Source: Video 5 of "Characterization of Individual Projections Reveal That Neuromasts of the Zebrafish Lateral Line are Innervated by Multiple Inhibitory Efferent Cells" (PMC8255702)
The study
The authors use transgenic zebrafish, some with mosaic labelling, to map the axons that inhibitory efferent neurons in the hindbrain send to the lateral line, whose sense organs (neuromasts) contain hair cells that detect water flow. They also film these axons and the sensory afferents during development.

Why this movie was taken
It is one of several higher-magnification time-lapse recordings of a single neuromast and the adjacent lateral line nerve in a living, anaesthetised, agarose-mounted fish. Sensory afferents are cyan (Tg(HGn39D), eGFP); inhibitory efferents are magenta (Tg(dmrt3a:GAL4;UAS:tdTomato), mosaic). Hair cells are not labelled. Top panel: both channels; bottom panel: efferents only. The printed clock runs from 00:00 to 06:16 hh:mm over 48 frames, about 8 min apart. Scale bar 20 µm. The methods indicate confocal imaging with a 63x objective. The age of this fish and which neuromast is shown are not stated.

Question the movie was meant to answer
How do the sensory afferent and inhibitory efferent processes at a neuromast and along the nearby nerve change over time, if at all?

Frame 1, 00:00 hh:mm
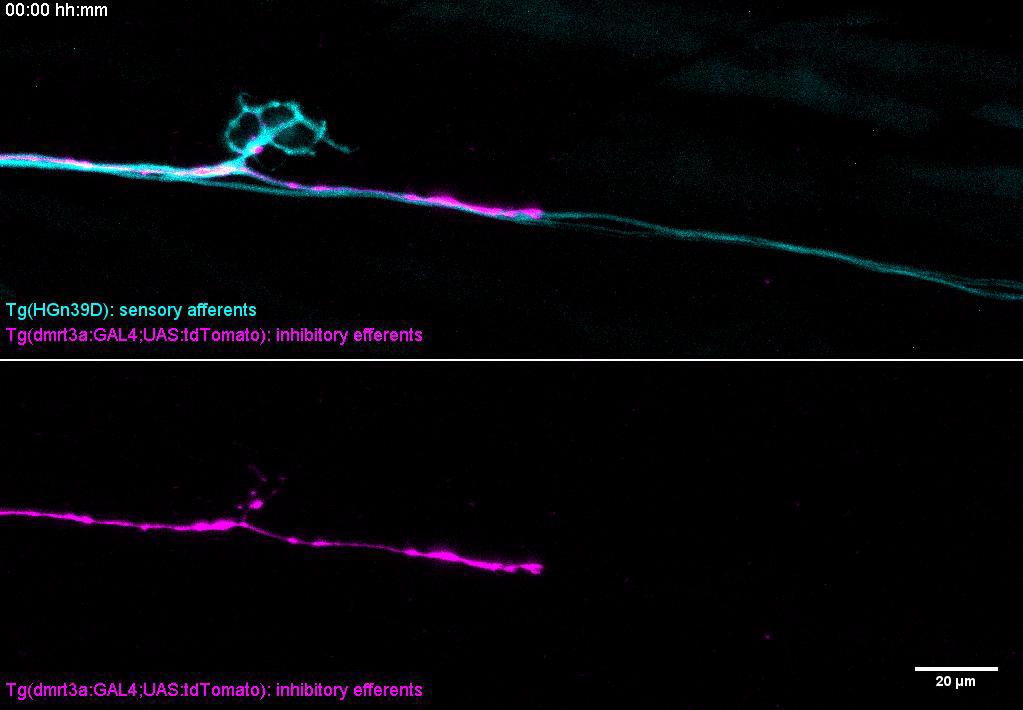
Two sets of axons that carry signals in opposite directions share this lateral line nerve. Hair cells in the neuromast, unlabelled here, convert water flow into glutamate release onto afferent terminals, whose cell bodies lie in a ganglion near the head. Hindbrain efferents project outward and, as other work shows, release acetylcholine that hyperpolarises hair cells, damping their response to the fish's own swimming (PMC8545859). The recording asks whether either arbor or the axons in the nerve are still being remodelled.

The afferents have already built a terminal arbor: a short branch leaves the nerve and opens into linked loops, probably wrapping the bases of hair cells, with a fine free process at the tailward edge and a shorter curled one on the head side. Other afferents run on past the neuromast, and the bundle is thinner there, so the tail is probably on that side. The tdTomato-labelled efferent follows the afferents and sends a sparse, beaded twig into the arbor, with two faint ends about 6–7 µm deeper among the loops. The main axon continues about 70 µm beyond the arbor before ending in a thick, varicose stretch while the afferents carry on. The beads may be presynaptic swellings or transported cargo. The blunt end could be a growth cone tracking the afferents, a stalled tip or a retracting one; a single frame cannot decide. Because labelling is mosaic, unlabelled efferents may extend further.

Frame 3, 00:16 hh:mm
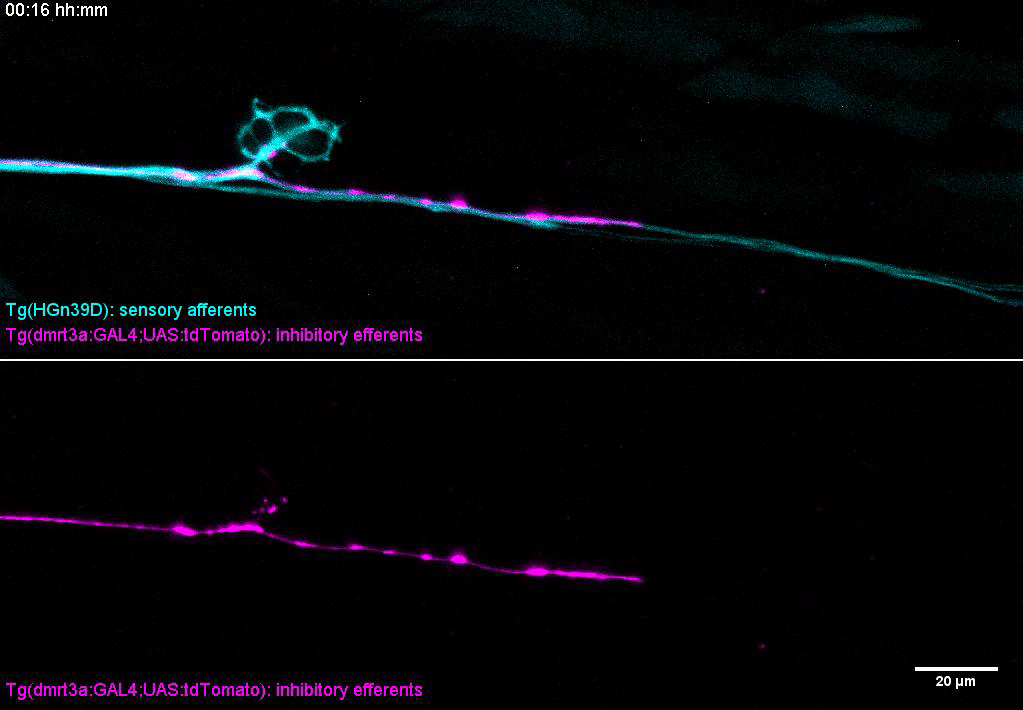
The efferent is still growing: its leading end has advanced tailward along the afferents by about 20 µm in 16 minutes, allowing for a small drift of the whole preparation. That settles the earlier question in favour of an active growth cone rather than a stalled or retracting tip. The advance was spread over both intervals, at more than 1 µm/min, which is fast for an axon and probably reflects a growth cone using the afferents as an adhesive track. Its change from a blunt, forked end to a slender one fits rapid advance; tdTomato filling a pre-existing fine process is less likely.

Behind the tip, the thick stretch has resolved into thin axon with nearly stationary swellings, one close to where the tip began. These may be cytoplasm or organelles left behind, or early varicosities.

At the neuromast, the afferent's free process withdraws almost completely while its loops persist, suggesting local exploration by a stable arbor. The efferent twig also changes: its two faint deep ends are lost, one still showing as a thin curved thread at 00:08 and barely traceable by 00:16, leaving only the cluster of beads. The twig has probably drawn back fine probes, although their tdTomato may simply have dimmed.

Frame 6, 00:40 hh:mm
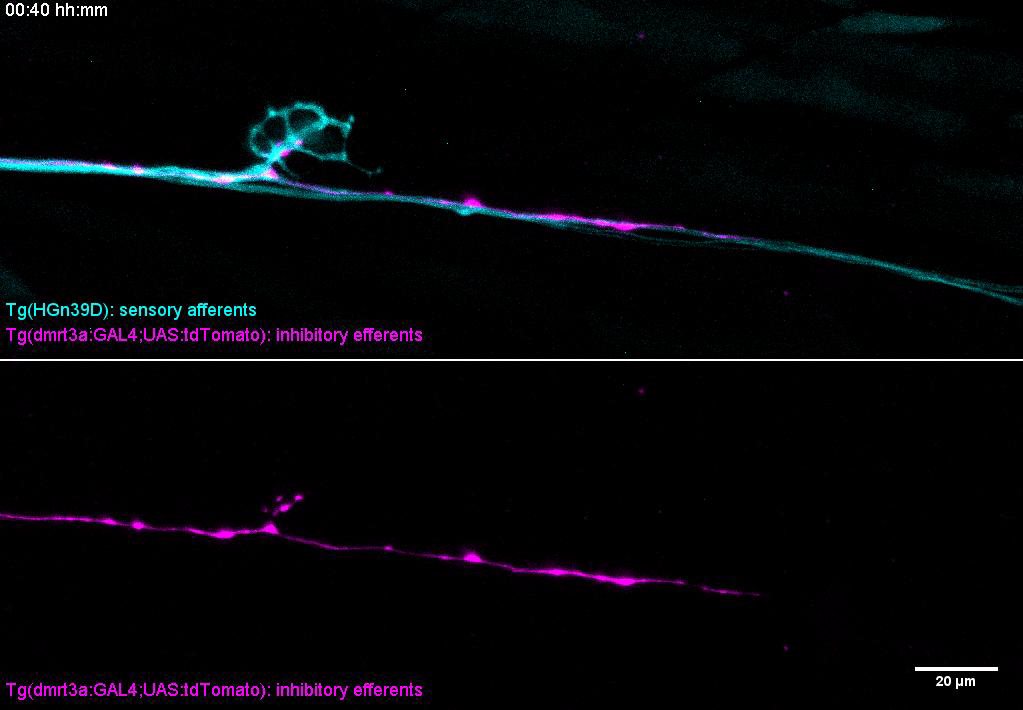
The efferent growth cone keeps advancing tailward without a clear pause, gaining about 25 µm along the afferents in 24 minutes after allowing for slight drift. Its leading 30 µm is now thin, faint and tapered, with a bright swelling behind it, so a slender leader probably explores the afferent track while more cytoplasm and membrane follow.

The swellings behave in two ways. A large one between neuromast and tip holds its place, making it a candidate early varicosity or anchoring point, whereas several small beads nearer the neuromast fade and those headward of it rearrange. Transported cargo or shifting cytoplasm would explain the latter, but 8-minute sampling cannot track individual beads reliably.

At the neuromast, an afferent loop sends out a new knob-tipped process, about 9 µm long, mostly within the last 8 minutes, while a process on the opposite side shortens. The loops persist, strengthening the idea of filopodia-like exploration from a stable arbor. The efferent twig does not visibly lengthen.

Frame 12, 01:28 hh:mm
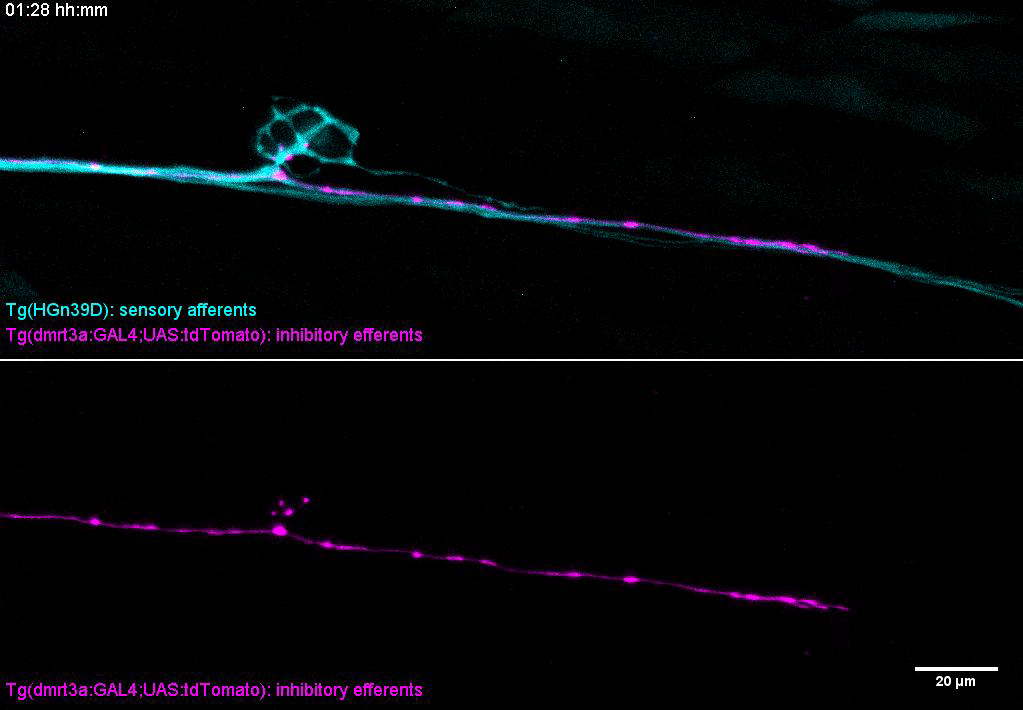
The efferent keeps growing along the afferents, but more slowly and unevenly: it gains about 20 µm in 48 minutes after allowing for drift. Its faint leader first shortens by about 8 µm, recovers, jumps about 10 µm between 00:56 and 01:04, then advances more steadily by a further 13 µm. Behind the tip, a thick stretch with a split end has moved forward, suggesting that the growth cone's bulk catches up as its leader probes.

The swelling I proposed as an anchored varicosity breaks up and shifts, so it was probably mobile cytoplasm or cargo. The one formerly behind the tip stays put, though smaller, making it a better candidate.

The afferent's knob-tipped process was not merely exploratory: it lengthens tailward at roughly 0.8 µm/min until it meets or overlies the nerve and continues alongside it. It is probably a new axon branch, perhaps guided by unlabelled cells. The main loops around it persist, while a thin afferent strand completes an extra loop on the nerve side by 00:48 and holds it to 01:28. The efferent twig sends a fine process about 4–5 µm tailward from its outermost bead at 01:04–01:12 and loses it again by 01:28, so it too probes without lasting extension.

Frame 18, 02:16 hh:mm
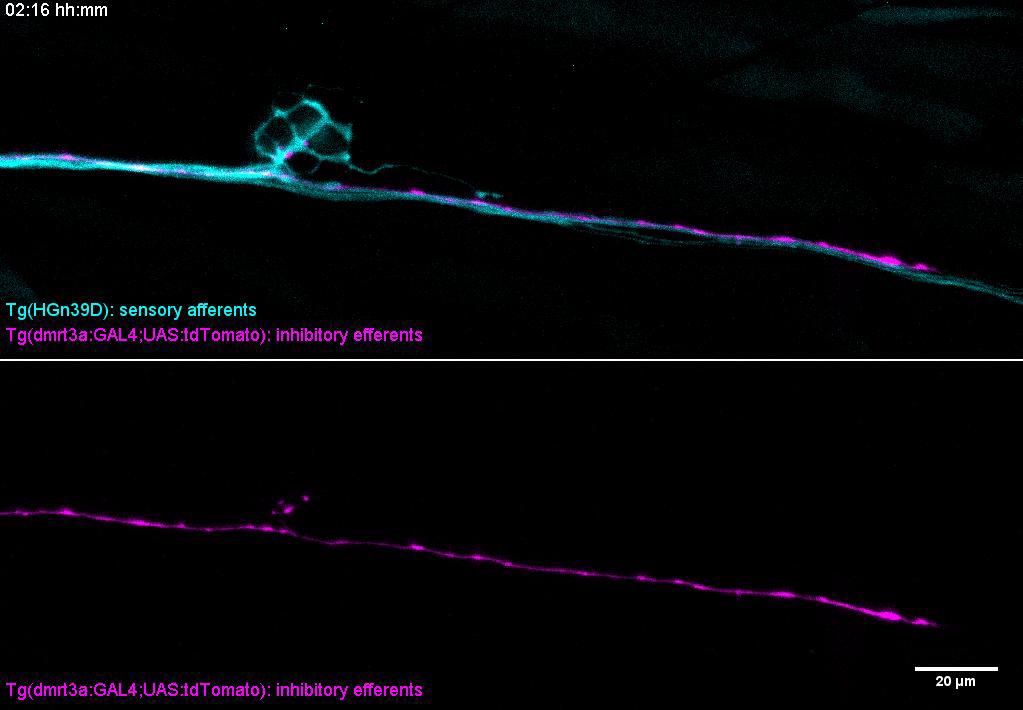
The efferent growth cone advances, then pauses. It gains about 23 µm along the afferents by 02:00, then its tip holds level or slips back slightly through 02:16. The cone's bulk keeps moving forward, gathering into two swellings near the tip as the faint leader shortens. This supports the idea that the leader probes first and cytoplasm and membrane then fill in behind it.

Along the shaft, the swelling I favoured as an early varicosity splits, re-forms and largely disperses, and the one where the twig leaves the axon disappears by 02:08. Neither was a lasting structure, so both were probably mobile cargo or cytoplasm. The twig's few beads persist without extension.

The afferent side branch reverses from growth to retraction. It extends alongside the nerve until about 01:44, when it is at least 55 µm long, then loses about 20 µm of its far end by 02:16 as its leading beads move back and gather into a knob beside the nerve. My reading of an established new axon branch was premature. The main loops persist, but thin parts of the arbor turn over: the strand closing the nerve-side loop opens at 01:36 and bridges it again by 02:16, while a process arching over the outer, head-side edge joins the arbor around 02:00 and encloses a new small space.

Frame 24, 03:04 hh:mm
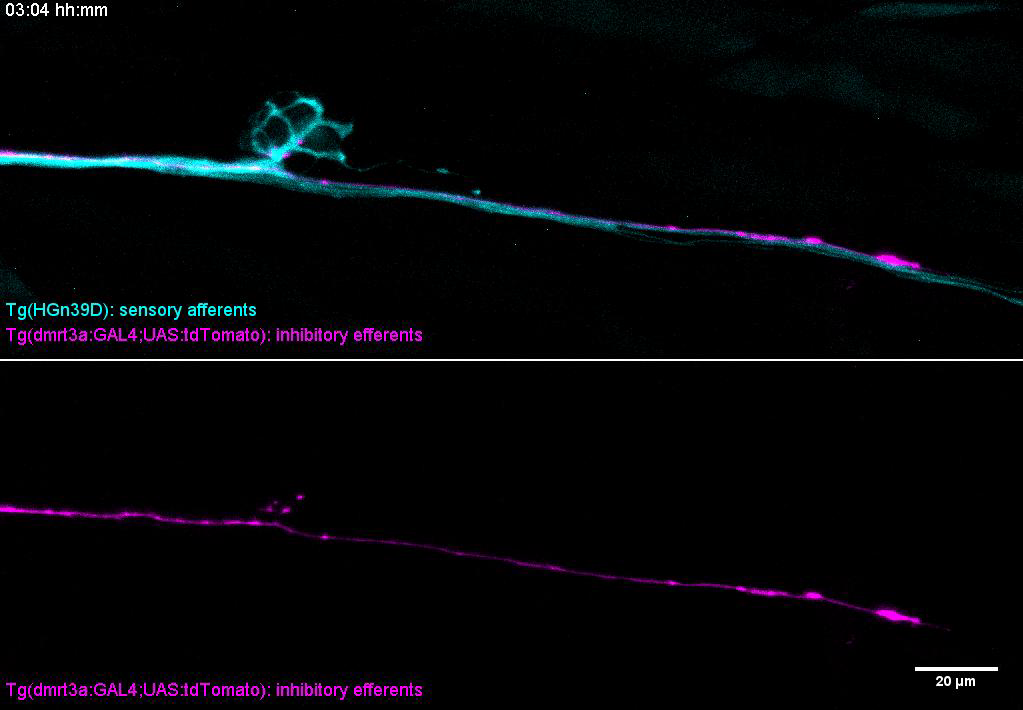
The efferent growth cone has settled into a sustained pause while continuing to probe. Allowing for drift, its bulk stays within about 2 µm of its place for 48 minutes, while the faint leader extends and shortens by up to about 6 µm, ending only about 2 µm farther along. The cone is therefore still motile but makes little headway, perhaps because its new protrusions are not stabilised or because it has met a local stopping cue; neither can be tested here.

Material still collects behind it: one swelling shifts about 8 µm toward the tip by 02:48, then stays put, while the shaft nearer the neuromast becomes thinner and less beaded. Forward transport of cytoplasm or cargo into the stalled end would explain this.

The afferent side branch continues to withdraw. Its terminal knob loses its forward extension and rounds up, and the connecting thread becomes faint and beaded. It may be thinning before further retraction or breaking up. The main loops persist and the small outer loop stays closed, while a filament that had reached tailward beyond it withdraws by about 02:48. The efferent twig's beads rearrange without extending.

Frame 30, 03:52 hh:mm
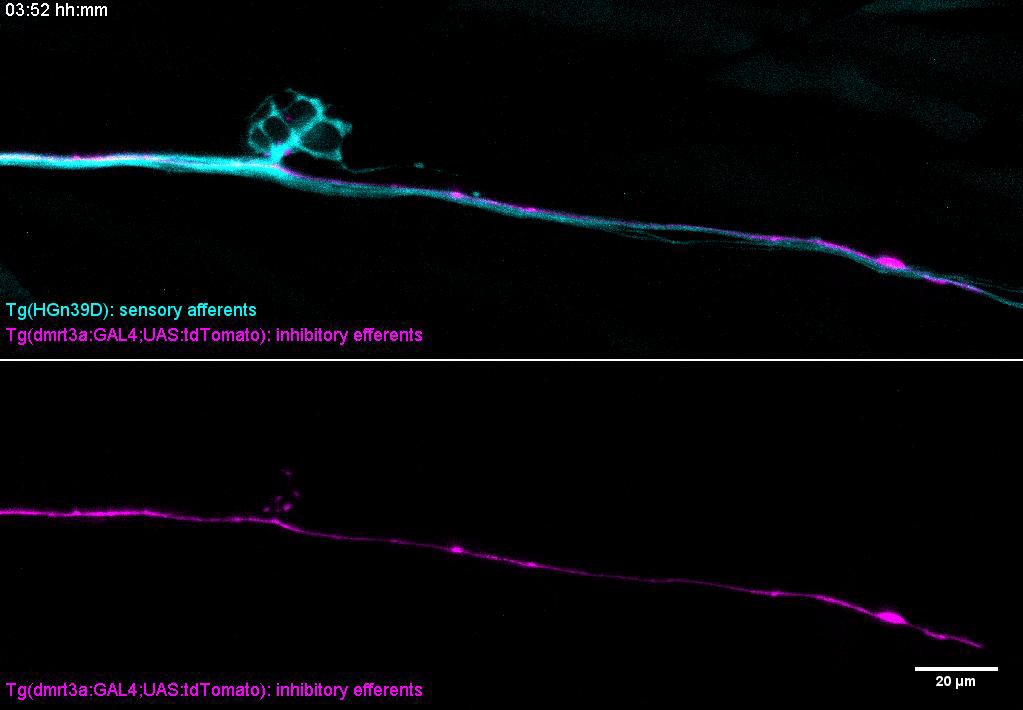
The efferent growth cone has left its pause. Its leader first shortens until about 03:20, then extends roughly 15 µm along the afferents in 32 minutes, ending about 8–9 µm beyond its 03:04 position. It is also more strongly filled with tdTomato, so cytoplasm is probably moving into a stabilised protrusion. The main swelling stays in place and rounds up while the leader grows away from it, so the cone's bulk has not yet caught up. The next swelling headward disperses, and new beads appear nearer the neuromast, which fits mobile material, though individual beads cannot be tracked.

The efferent twig reaches deeper again: from 03:36 a faint bead persists about 5–6 µm deeper among the afferent loops, close to the spot that one of its faint ends occupied at 00:00. The twig may be returning to a favoured site near a hair cell, although refilling of a fine process that had never fully withdrawn is possible.

On the withdrawing afferent branch, a swelling shifts about 5 µm back toward the neuromast while the distal knob shrinks in place, which favours retraction leaving a remnant. Yet a fine process beyond the swelling reaches almost to the knob at 03:36 before shortening by a few micrometres, so the branch still probes. The main loops persist.

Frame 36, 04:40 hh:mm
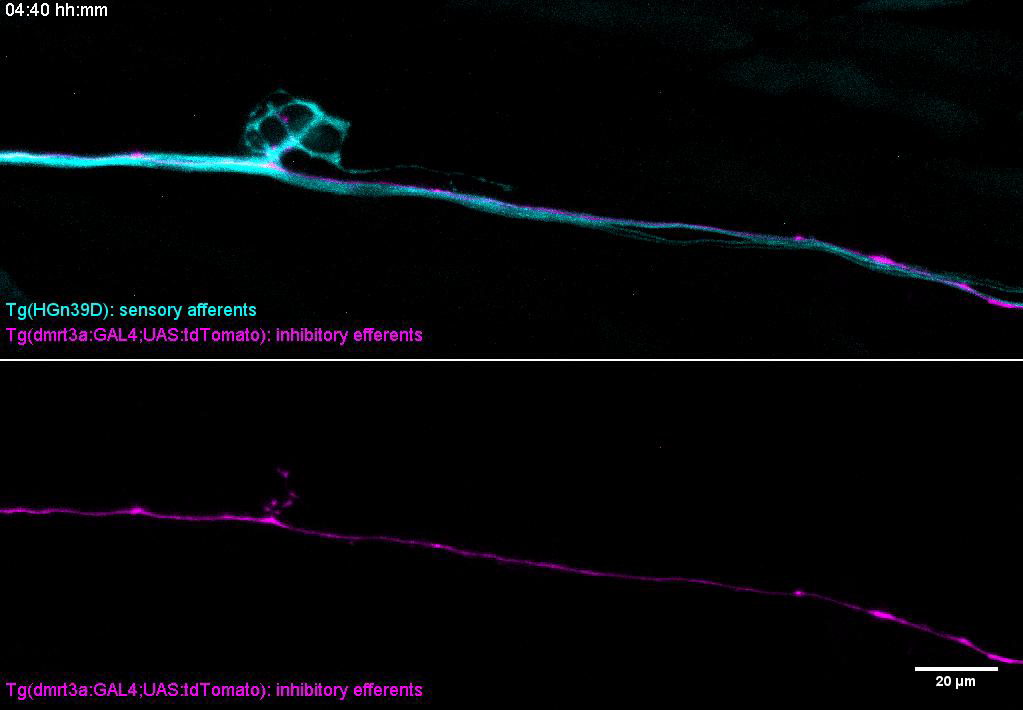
The efferent growth cone's advance continues and its bulk now catches up. The leader gains about 7 µm by 04:00, then reaches the edge of the field by 04:08, so its later rate cannot be measured. Behind it, the main swelling stays nearly in place but shrinks and elongates as the leading stretch thickens with tdTomato. That fits cytoplasm and membrane moving forward to fill a stabilised protrusion. Smaller shaft swellings appear and vanish between time points, again behaving like mobile cargo rather than fixed varicosities.

The afferent side branch turns from withdrawal to regrowth: after its proximal swelling disperses, it becomes a fine, nearly continuous process again. From about 04:16 its end advances tailward at roughly 0.6 µm/min, running just beside the nerve past where the old knob lay. Retraction followed by renewed growth is likely, perhaps along the same unlabelled substrate.

The efferent twig's deepest bead persists and brightens, and a thin link to the rest of the twig becomes visible, strengthening the case for a real extension, but it goes no deeper. The main afferent loops persist.

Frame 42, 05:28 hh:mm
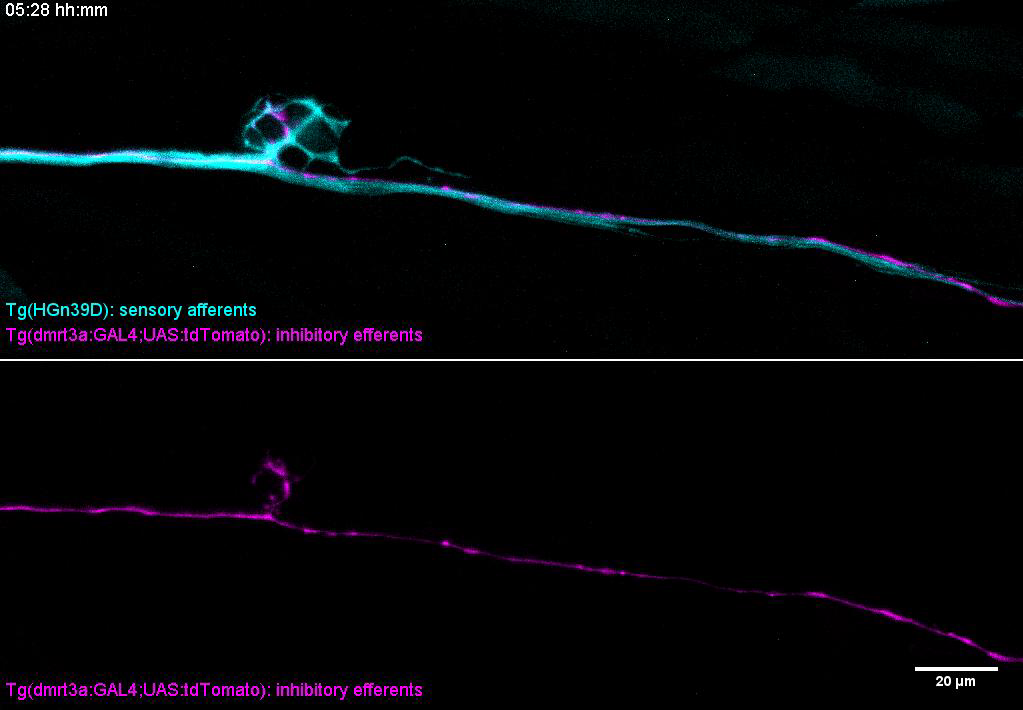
The efferent twig now invades the neuromast. At 04:48 its deepest bead sends a process about 4 µm toward the head side, and by 04:56 the beads behind it are joining into a curved line. By 05:12 this is a nearly continuous process, and at 05:20 its end spreads into a small fan resembling a growth cone. By 05:28 tdTomato-labelled processes curve around much of one afferent loop, forming an arc about 9 µm across, and a faint side process points tailward. This supports the earlier extension, although some of the change could be filling of existing fine processes. The space inside probably holds a hair cell, which would bring the efferent close to its likely target, but neither the hair cell nor a synapse is visible.

The afferent side branch reverses again: after 04:48 its end draws back by more than 15 µm, then regains about 5 µm by 05:28, so repeated probing and retraction describes it best. The main loops persist, and a thin strand again bridges the space on the nerve side by 05:20.

Along the nerve, the efferent's large swellings disperse into smaller ones, again as mobile material would; its leading end remains out of view. Farther tailward, a thin afferent strand that had run loosely beside the main bundle fades from about 05:12, through withdrawal or loss from the imaged depth.

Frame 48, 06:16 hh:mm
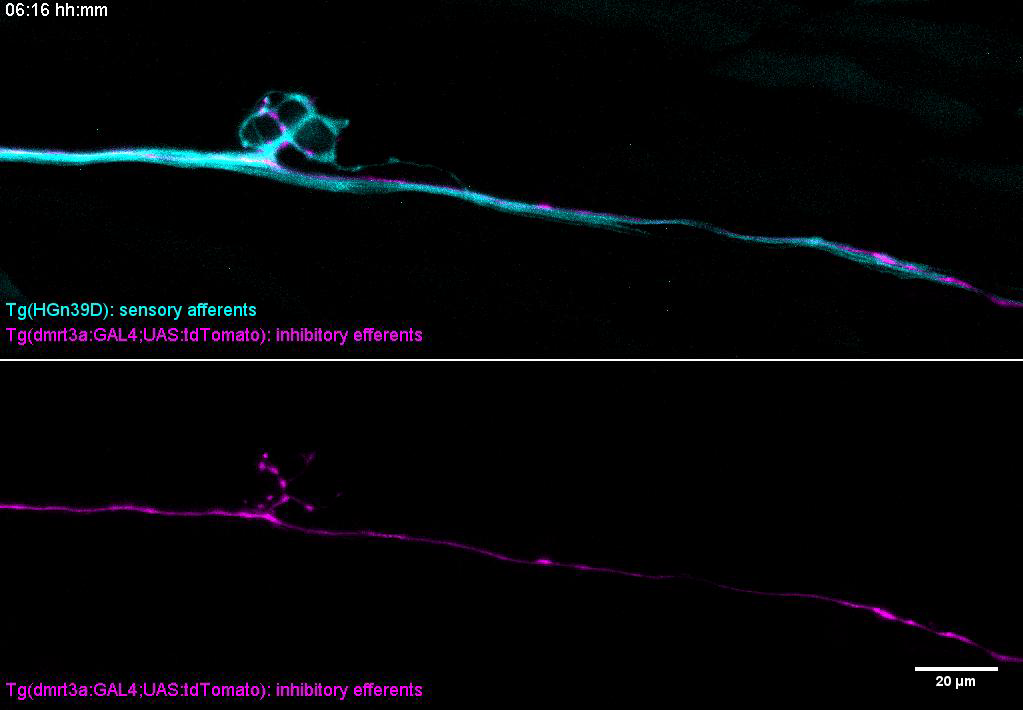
The efferent twig is now branching and redistributing within the neuromast. By 05:36 two branches run tailward from it. One ends in a small fan by 05:52. The other, nearer the nerve, is about 5 µm long with a bead at its end; it reaches roughly 12 µm along an afferent loop at 06:00–06:08, and by 06:16 is clear for only about 7 µm, with a faint bead beyond. Meanwhile the head side of the arc around one afferent loop fades from about 05:52, so that embrace was not a settled contact. The twig is probably sampling several hair cells, keeping some branches and withdrawing others; changes in tdTomato filling may contribute.

The afferents remodel too: a strand between the two loops nearest the nerve disappears, though most of the arbor persists. The afferent side branch shortens until about 05:52, then regrows and curves until it meets or overlies the nerve by 06:08, again showing repeated probing. Farther tailward, the thin strand beside the bundle now ends freely, and afferent signal near the field edge drops to about a third of its 05:04 level while the bundle just headward brightens. The efferent dims there as well, so the nerve leaving the imaged depth is at least as likely as withdrawal.

Along the efferent shaft, small swellings vanish while a large one forms midway by 06:08 and another brightens nearer the field edge, consistent with mobile material. Thus, both axon types are still remodelling when the recording ends.

